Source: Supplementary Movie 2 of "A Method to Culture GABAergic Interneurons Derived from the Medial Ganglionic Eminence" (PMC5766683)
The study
The authors set up protocols to culture dissociated cells from the medial ganglionic eminence (MGE) of E14.5 mouse embryos, a source of cortical and hippocampal GABAergic interneurons, and compare cells of different genotypes.

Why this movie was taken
It is the wild-type (C57BL/6J) half of a random-migration assay; a separate movie shows cells from Rac3 knockout mice, which lack the Rac3 GTPase. Cells were plated on Matrigel-coated glass coverslips (2.5 mg/ml; 100,000 cells per well) and filmed on day 2 in vitro at 37°C in a CO2-controlled chamber. Single panel, phase contrast, Zeiss Axiovert S100, 20x objective; no fluorescent marker, so grey levels report no specific molecule. About 9 min per frame. The methods describe 14 h tracking with 95 time points, but this file has 76 frames, so its exact span is unsure. No clock or scale bar is visible in the frames provided.

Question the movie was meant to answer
Do wild-type MGE-derived cells change position or shape over hours on this substrate, and if so, how, how fast and in what directions?

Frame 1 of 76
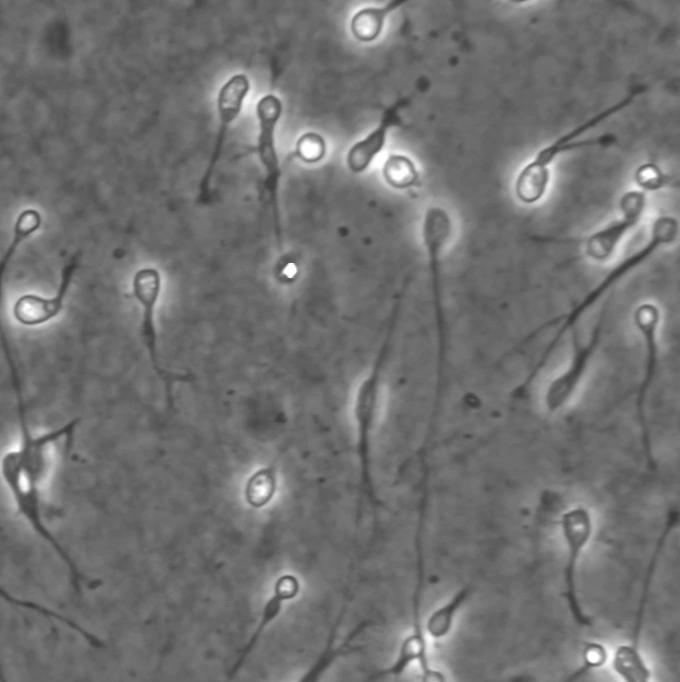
These are young interneurons, or cells about to become them, dissociated from the MGE, the ventral forebrain region whose neurons migrate tangentially into cortex and hippocampus. In other work, such cells advance in two alternating steps: the leading process extends and branches, using actin at its growth cones to explore. The centrosome and Golgi then move into a swelling ahead of the soma, and the nucleus jumps toward it, pulled by microtubule motors and pushed by actomyosin contraction at the rear. Rac GTPases help drive the actin protrusion. Here, wild-type cells on Matrigel, without tissue guidance cues, set the baseline against which Rac3-null cells will be compared.

At the start, most cells are already polarised: a compact oval soma carries one dominant process, often several soma lengths long, ending in a thickened, growth-cone-like tip. One cell's process forks into two such tips, as if sampling two directions, and a few somata have a bulge in the process just ahead, possibly the swelling that precedes a nuclear jump. Processes point in different directions, so no common cue is evident. A few rounded, phase-bright cells lack long processes and may be poorly attached, dividing or dying. One still frame cannot show which cells are migrating, or whether a given process leads or trails.

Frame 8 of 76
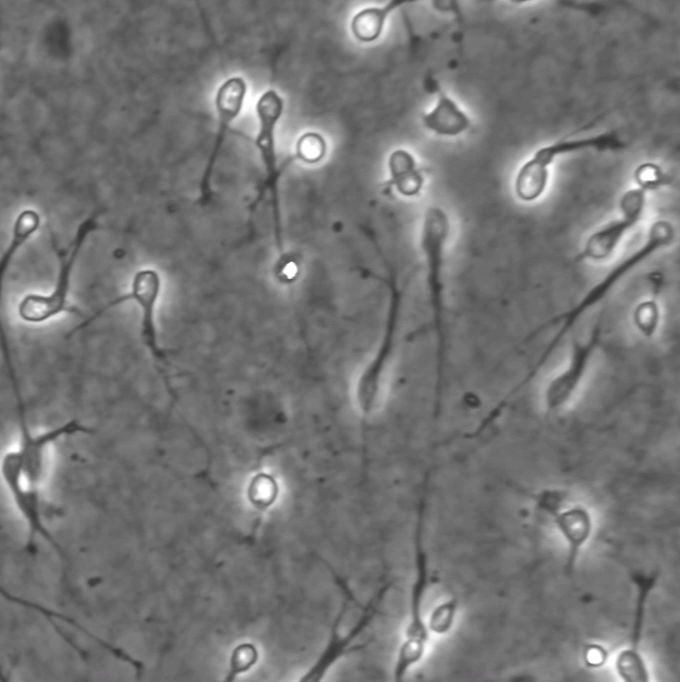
Over roughly an hour, these cells mostly rebuild their processes while few somata travel, as expected if exploration and nuclear movement alternate. The forked cell at the right resolves its choice: one branch thins and withdraws while the other thickens. The central bipolar cell loses most of its lower process and elaborates a branched upper one, and another cell at the right withdraws its long process and sprouts at the opposite pole. Both look like polarity reversals, probably through local shifts in actin and microtubule stability.

A cell near the bottom shows soma translocation: after staying nearly still, its soma advances several soma lengths along its process, toward and past where the swelling lay, consistent with nucleokinesis.

One rounded cell splits into two smaller, still-touching bodies, probably completing mitosis, so the culture apparently retains some progenitors. Its neighbour drops its leading process, becomes short and angular, and moves away; contact repulsion is possible but unproven.

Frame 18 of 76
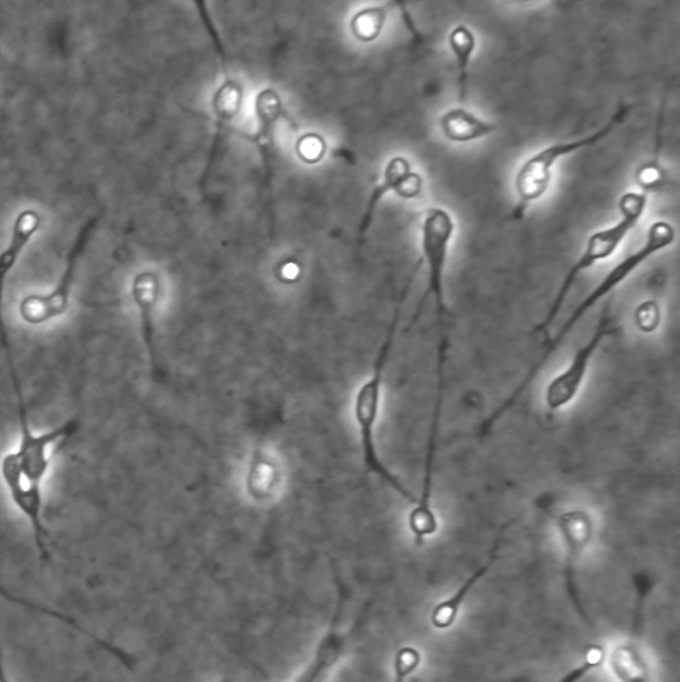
Over about 90 minutes a second migrating cell near the bottom, one with a long upward process, shows the two-step cycle clearly. Its soma jumps to where the swelling in its leading process had been, rests for about 45 minutes while a new swelling forms ahead, then jumps again to that position. Each jump falls between consecutive frames, so it takes no more than about 9 minutes. The swelling probably holds the centrosome and Golgi, and rear actomyosin with some microtubule pulling probably moves the nucleus, but none of these is visible here.

The central bipolar cell regrows its lower process, so the earlier "polarity reversal" was only temporary. This process forks; one branch reaches the migrating cell and persists, while the other withdraws. Its soma barely moves, and contact brings no obvious repulsion yet.

One cell of the dividing pair extends a long process while still touching its sister, about an hour after the split, suggesting rapid polarisation after mitosis. Other cells grow new processes with little soma displacement, whereas a rounded cell at lower left loses its processes and becomes granular, possibly dying or rounding up to divide.

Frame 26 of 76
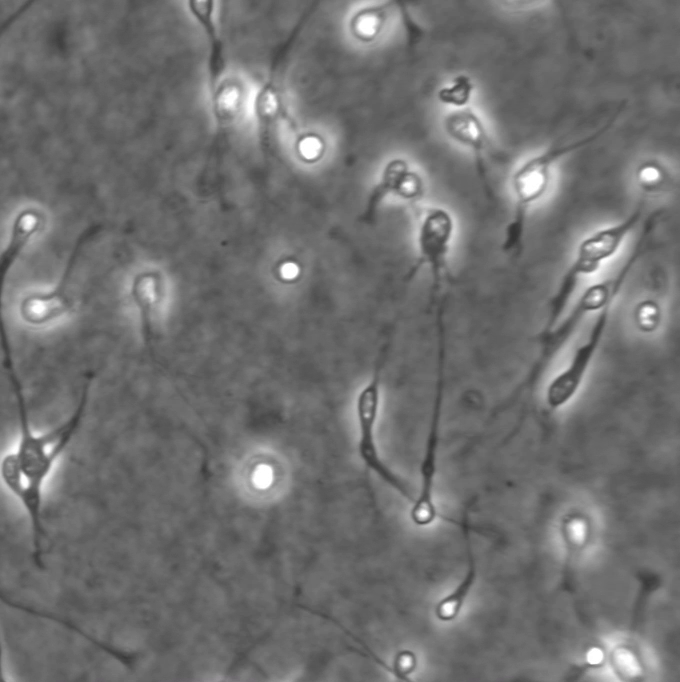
Two cells on the right move their somata in abrupt steps, showing that the jump-and-pause cycle is not peculiar to one cell. The first holds still for about half an hour behind a thick leading process, then advances about four soma lengths between consecutive frames (about 9 minutes) and stays there, leaving a trailing process. Force probably builds before a sudden release, mainly through rear actomyosin contraction. Beside it, a small soma reaches the swelling ahead and leaves a larger, lobed body, though a second cell's soma there cannot be excluded.

Elsewhere, polarity is renegotiated without travel. One cell builds a broad growth cone at its lower pole while its long upper process thins. Near the top, a cell drops one process and extends another away from a neighbour, which later advances and crumples against it: contact repulsion is plausible, unproven.

The earlier migrating cell pauses throughout and forms a new swelling ahead of its soma. A thin process seems to sprout from its side, but it lies in line with the central bipolar cell's process and is probably that neighbour's tip growing past. The granular cell rounds up and brightens, consistent with entry into mitosis, detachment or death.

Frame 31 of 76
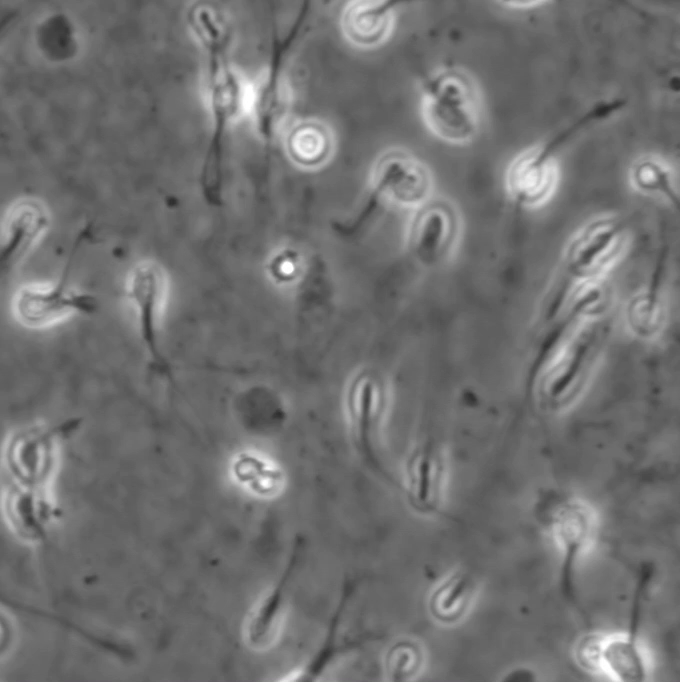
The migrating cell near the centre ends its pause. Its soma elongates and advances about one soma length into the swelling formed earlier, between the last two frames. This repeats the swelling-then-nucleus cycle, although a focus shift midway through the interval makes earlier outlines hard to compare. Near the bottom, another soma follows its leading process about one soma length over roughly 18 minutes, in smaller steps, so not every advance is a single abrupt jump.

The new focal plane shows that the cells use depth as well as the plane: two round cells at the right edge prove to have processes, and others show growth cones barely visible before. This corrects my reading of round, bright cells as probably unattached or dying; a process at another depth can be missed.

The granular cell left of centre, which had lost its processes and rounded up, separates into two touching bodies within about 9 minutes. That sequence fits mitotic rounding followed by cytokinesis better than detachment, though its lobed outline leaves apoptotic fragmentation possible.

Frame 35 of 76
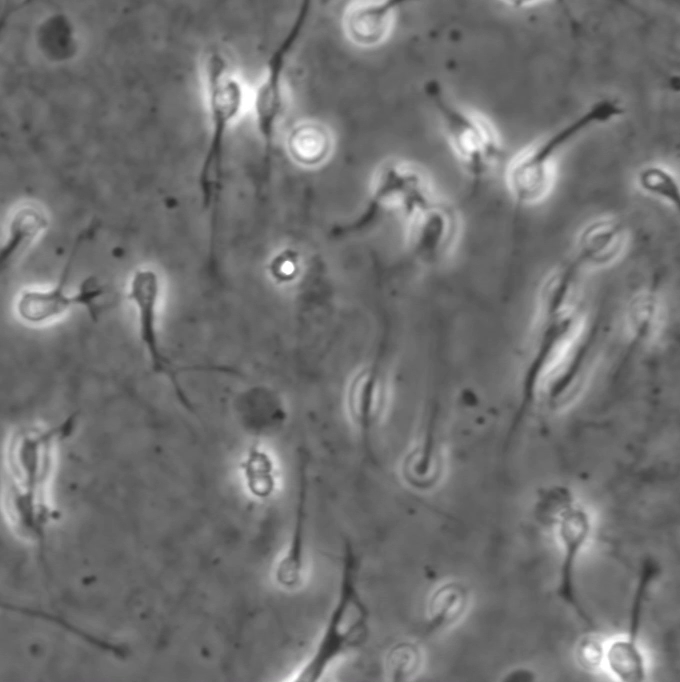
Somata here travel across other cells as well as along their own processes. At upper left, a soma arriving from above jumps about two soma lengths onto the stationary cell within one frame (about 9 minutes) and stays against it, while a thin process lengthens below. That process may belong to the newcomer, which would then be following it past its neighbour.

Near the top right, the small cell that had crumpled against its neighbour merges with that neighbour's outline, while the neighbour stretches and a process extends below the two. In the last frame a bright mass sits at the base of this process, probably the small cell crossing over. One cell shifting its own soma remains possible, because the two outlines overlap.

The cell near the bottom advances about three soma lengths in about 36 minutes, through alternating round and knobbed shapes, while its leading tip extends further still. Here exploration and nuclear transport overlap rather than alternate.

The left-hand cell's growth cone condenses, then re-forks. The two bright bodies remain paired, without further fragmentation; this modestly favours division, but their small surface protrusions leave death possible.

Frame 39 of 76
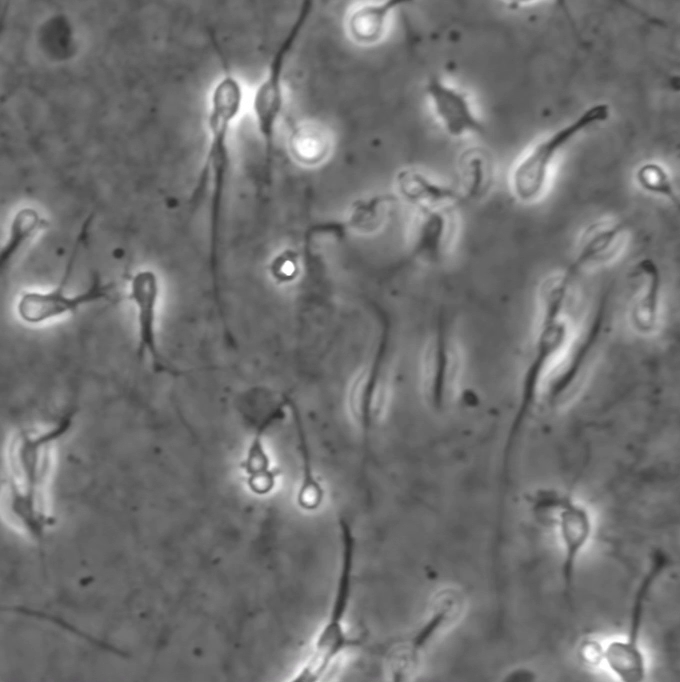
Three cells carry out fast nuclear translocation within this half-hour, and the sequence differs little between them. The cell below centre holds its soma still for about 18 minutes, then carries it roughly three soma lengths along its leading process over the next 18. The earlier central migrant, right of centre, makes most of its advance, about four soma lengths, within the last 9 minutes. The process-bearing daughter of the first dividing pair also moves then, leaving its sister along a process whose tip had already turned sharply, so steering preceded nuclear movement. This fits force building before release, probably mainly by rear actomyosin contraction.

The upper body of the bright pair grows a tapered process, so division with early polarisation is now far likelier than fragmentation. Near the top right, the two overlapping bodies separate: the small one emerges below and its neighbour flattens, so the small cell most likely crossed it. Contact there delayed migration at most.

At upper left, the newcomer's soma sinks into the outline of the stationary cell, while the lower process lengthens by several soma lengths and a side branch thins. This is probably the newcomer's leading process, consolidating one direction before its soma moves on.

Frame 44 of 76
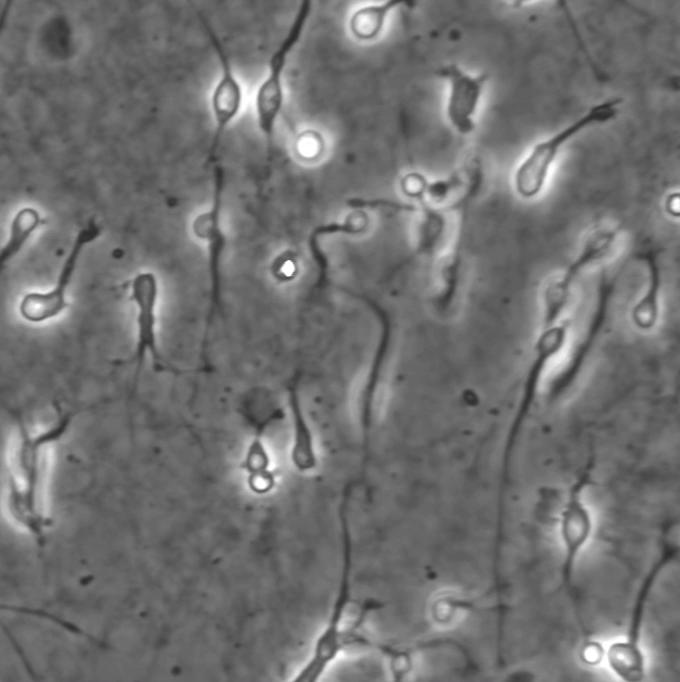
The left-hand cell settles its fork: within about 18 minutes the branch toward its neighbour thins, then withdraws, while the other thickens behind a broader growth cone. Its soma barely moves, so it commits to a direction before any nuclear advance. Material and cytoskeletal support are probably redirected to the surviving branch.

At upper left, the soma that had merged with the stationary cell emerges on its far side, along the lower process. It rests there for about 27 minutes, then jumps about three soma lengths down the process within about 9, while the original soma stays put. The newcomer has therefore passed over or under its neighbour and resumed its own cycle, so contact neither stopped nor turned it.

The cell right of centre rests for about 27 minutes, then covers several soma lengths along its upward process in about 18. Beside the bright pair, a round soma advances about one length after a swelling appears ahead, then flattens, again matching swelling-then-nucleus.

At lower right, a cell replaces its sideways upper growth cone with an upward one without travelling.

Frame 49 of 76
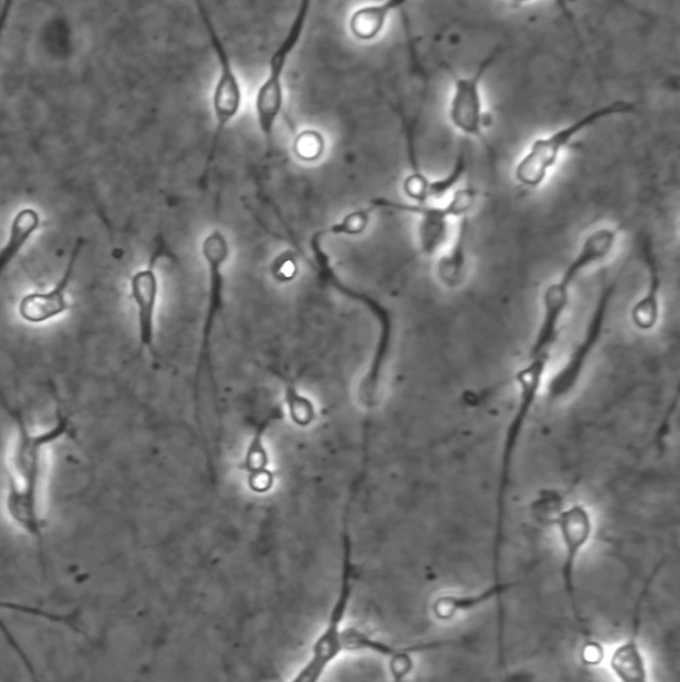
Two neighbours on the left give up established growth cones after apparently touching. The left-hand cell's tip swings toward the next cell, reaching its upper pole about 18 minutes in, then loses its growth cone and thins. My earlier reading that it had committed to a direction was premature. The touched cell withdraws its lower fork and sprouts a curved process at the opposite pole. Contact repulsion, perhaps through local loss of actin protrusion, is plausible, but the timing alone cannot prove it. Neither soma travels.

Nuclear movement shows both tempos. Right of centre, a soma barely moves for about 36 minutes, then jumps along its long lower process in the last 9, becoming angular. Beside the dividing pair, another soma advances gradually while its tip hardly extends, so its leading process shortens.

The upper-left migrant extends two long, thin leading branches but moves its soma only modestly. At lower right, a cell withdraws its new upper process and keeps the lower one, so that choice too was provisional.

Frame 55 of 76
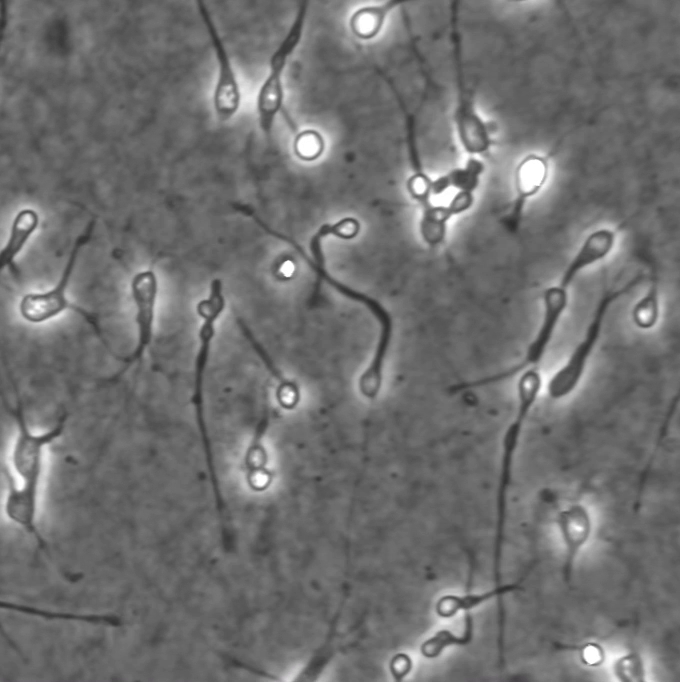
The migrating cells travel by jumps, while others reassign their leading process. At the bottom, a small cell advances beside its neighbour in the first 9 minutes, rests for about 27, then moves on to the right over the last 18. Its leading process has bent sharply upward, so steering again precedes the soma. The neighbouring larger soma leaves the field, and its upper, trailing process thins and withdraws.

The upper-left migrant resolves its two leading branches into one within about 18 minutes. This process thickens and extends, and only then does the soma become knobbed and shift toward it, possibly as the nucleus squeezes into its neck.

Near the top right, the lobed cell withdraws its long process, rounds up and builds a fan-shaped growth cone at the opposite pole, a clear polarity reversal so far without travel.

On the left, a new process reaches toward the neighbour's lower fork, so any contact repulsion there is not lasting avoidance.

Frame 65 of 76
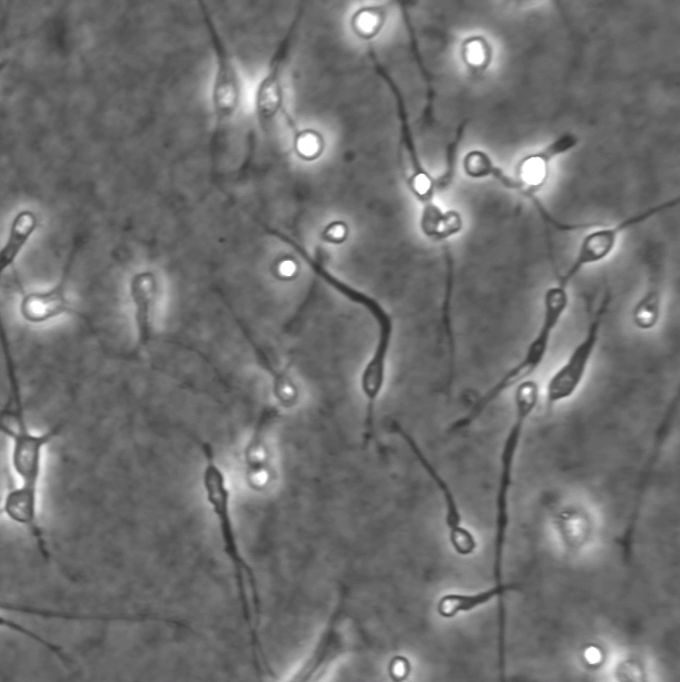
Tip steering and nuclear transport remain separable here. The upper-left migrant's soma makes two advances within about 18 minutes each, pauses for about 27, then advances again, becoming narrow and angular. Its leading process, which I described as resolved to one branch, ends up forked again, so that choice was provisional.

The small cell at the bottom follows its earlier turn: its soma rests for about 27 minutes while a long process grows upward, edges forward about one soma length, then jumps between two and three more within about 9 minutes. This strengthens the idea that the process sets the path.

The lobed, bright cell near the top right reverses polarity again: a new growth cone appears opposite the fan-shaped one, both coexist briefly, then the older one disappears. Rear–front competition for actin and microtubule support is plausible. The curved central cell likewise sprouts a rear process as its long one shortens.

Two cells give up their processes and round. One near the top also retreats; another, at lower right, had stayed in place throughout and loses its lower process by the last frame. Mitosis, detachment and death all remain possible.

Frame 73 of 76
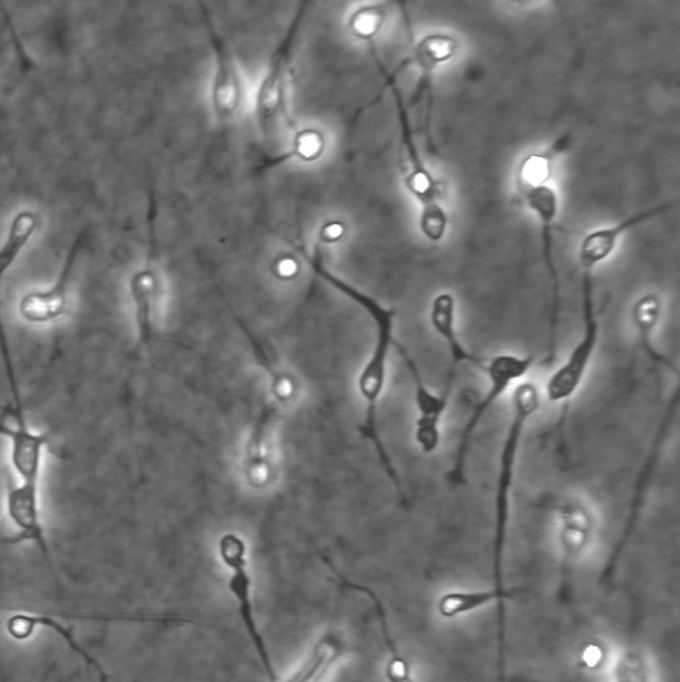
A long-stationary cell at lower right probably divides. Having lost its processes it brightens and elongates, then a furrow appears and two touching bodies lie within the old outline, all within about 27 minutes; a process reappears on one side at once. Without a nuclear marker the division is inferred, but it suggests that a cell with a process can withdraw it, divide and regrow one.

Elsewhere somata follow paths their processes had already laid down. In the touching pair above centre, one soma leaves down its long process, rests about 9 minutes, jumps roughly two soma lengths within the next 9, and pauses again. During that pause it withdraws its trailing process and forks its leading one, so exploration resumes while the nucleus is still. Right of centre, a swelling travels down the leading process with the soma behind it; the soma then reaches that site within 9 minutes and turns angular, consistent with nucleokinesis. A nearby cell instead climbs by smaller steps, while its tip repeatedly touches the curved cell.

Near the top right, a round body draws up to the bright cell, then slips below it with a long process ahead. It is probably a separate migrant, so some polarity changes I credited to the bright cell may be its own. The cell that rounded up near the top sprouts processes and shifts sideways without dividing, which argues against death.

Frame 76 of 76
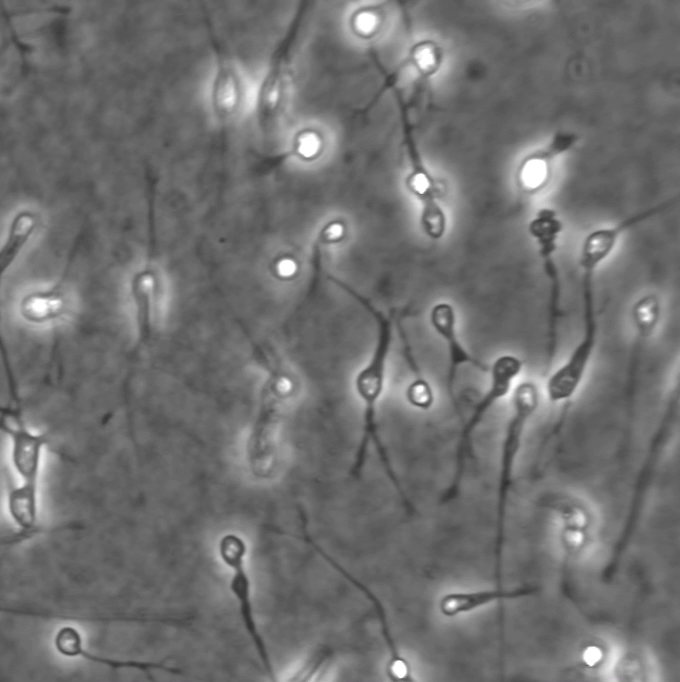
The cells are still cycling between exploration and nuclear transport as the recording ends, with no shared direction. At lower left, a soma holds for about 9 minutes, becomes knobbed as it advances about two soma lengths in the next 9, then rounds up beside its new leading process. The central climber likewise moves its soma up into the angular swelling, withdraws its lumpy rear within about 18 minutes and becomes round. Rear actomyosin contraction is a likely cause.

The cell below the bright, rounded one separates from it, confirming two cells. Its newly knobbed outline may mark translocation, as in those two cells, though early apoptotic blebbing cannot be excluded.

Others explore without travelling: the curved cell forks its rear process as its upper one thins, and the bottom cell lengthens and re-forks its process.

Wild-type MGE cells therefore move intermittently on Matrigel, along repeatedly revised processes, while many somata stay put.

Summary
MGE-derived cells move by extending a process, steering and revising its tip, then carrying the nucleus along it. In other work, Rac1 and Rac3 together support lamellipodia, growth cones and a single long leading process [PMC4537417], while rear actomyosin, with limited microtubule pulling, moves the nucleus [PMC4396449]. None of these is visible here.

At the start most cells were already polarised. In the first 2.5 h, most rebuilt processes while few travelled, but two cells near the bottom moved, and one clearly showed the cycle: swelling ahead, soma jump, pause. Around 3–6.5 h more somata jumped, some covering three to four soma lengths in 9–18 min. Two migrants met other cells, overlapped them and emerged on the far side. From 6.5 to 11 h, migrants kept jumping along paths their tips had laid down, then withdrew trailing processes and forked again. Throughout, many somata stayed nearly in place, while their processes grew, forked, withdrew or switched poles. Three cells probably divided, within the first 20 min and at about 4.3 and 10 h. Times assume 9 min per frame, giving roughly 11 h in total.

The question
Wild-type cells change both position and shape, so the movie answers this clearly in kind but only partly in number. Movement is saltatory: rests from 9 min to about 1.8 h separate jumps of one to four soma lengths over 9–18 min (frames 11–31, 36–44 and 56–73), although some somata advance more gradually (frames 44–49 and 65–73). Shape changes more widely: growth cones, branches and polarity are revised even in cells that stay put (frames 1, 39, 55 and 76). Individuals travel in different and sometimes reversed directions, with no common heading. Without a scale bar, full tracks or replicate fields, I cannot give micrometres per hour or rigorously test randomness, and this movie alone says nothing about Rac3's role.

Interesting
Many processes lie along a similar axis, pointing either way, most clearly in frames 1, 39, 65 and 76, which refines my "no common direction". The single field of the Rac3-knockout movie shows only weak alignment. Matrigel texture or plating flow could align cells without giving them a heading. I have moderate confidence in the alignment, since the same cells recur between frames, and low confidence in the cause. Measure process angles across many fields, image the matrix, and vary the plating direction.

In two of the probable divisions, one daughter builds a process while still touching its sister (frames 10–18 and 31–39), and one such daughter later migrates away (frames 38–39). In the third, the parent had a process before rounding and one reappears right afterwards (frames 62–70). Polarity may therefore be set very early, or partly kept through mitosis. I am fairly confident about the processes and less so about the divisions. Label nuclei with H2B and progenitors with EdU, then stain for neuronal markers.

Nuclear transport shows two tempos: abrupt jumps, often behind a swelling, and smaller steps while the tip still explores. These may reflect different balances of microtubule pulling and rear contraction, or different cell types. I am confident of both tempos and unsure of the cause. Film labelled centrosomes and nuclei every minute, with dynein or myosin II inhibited, then identify subtypes.

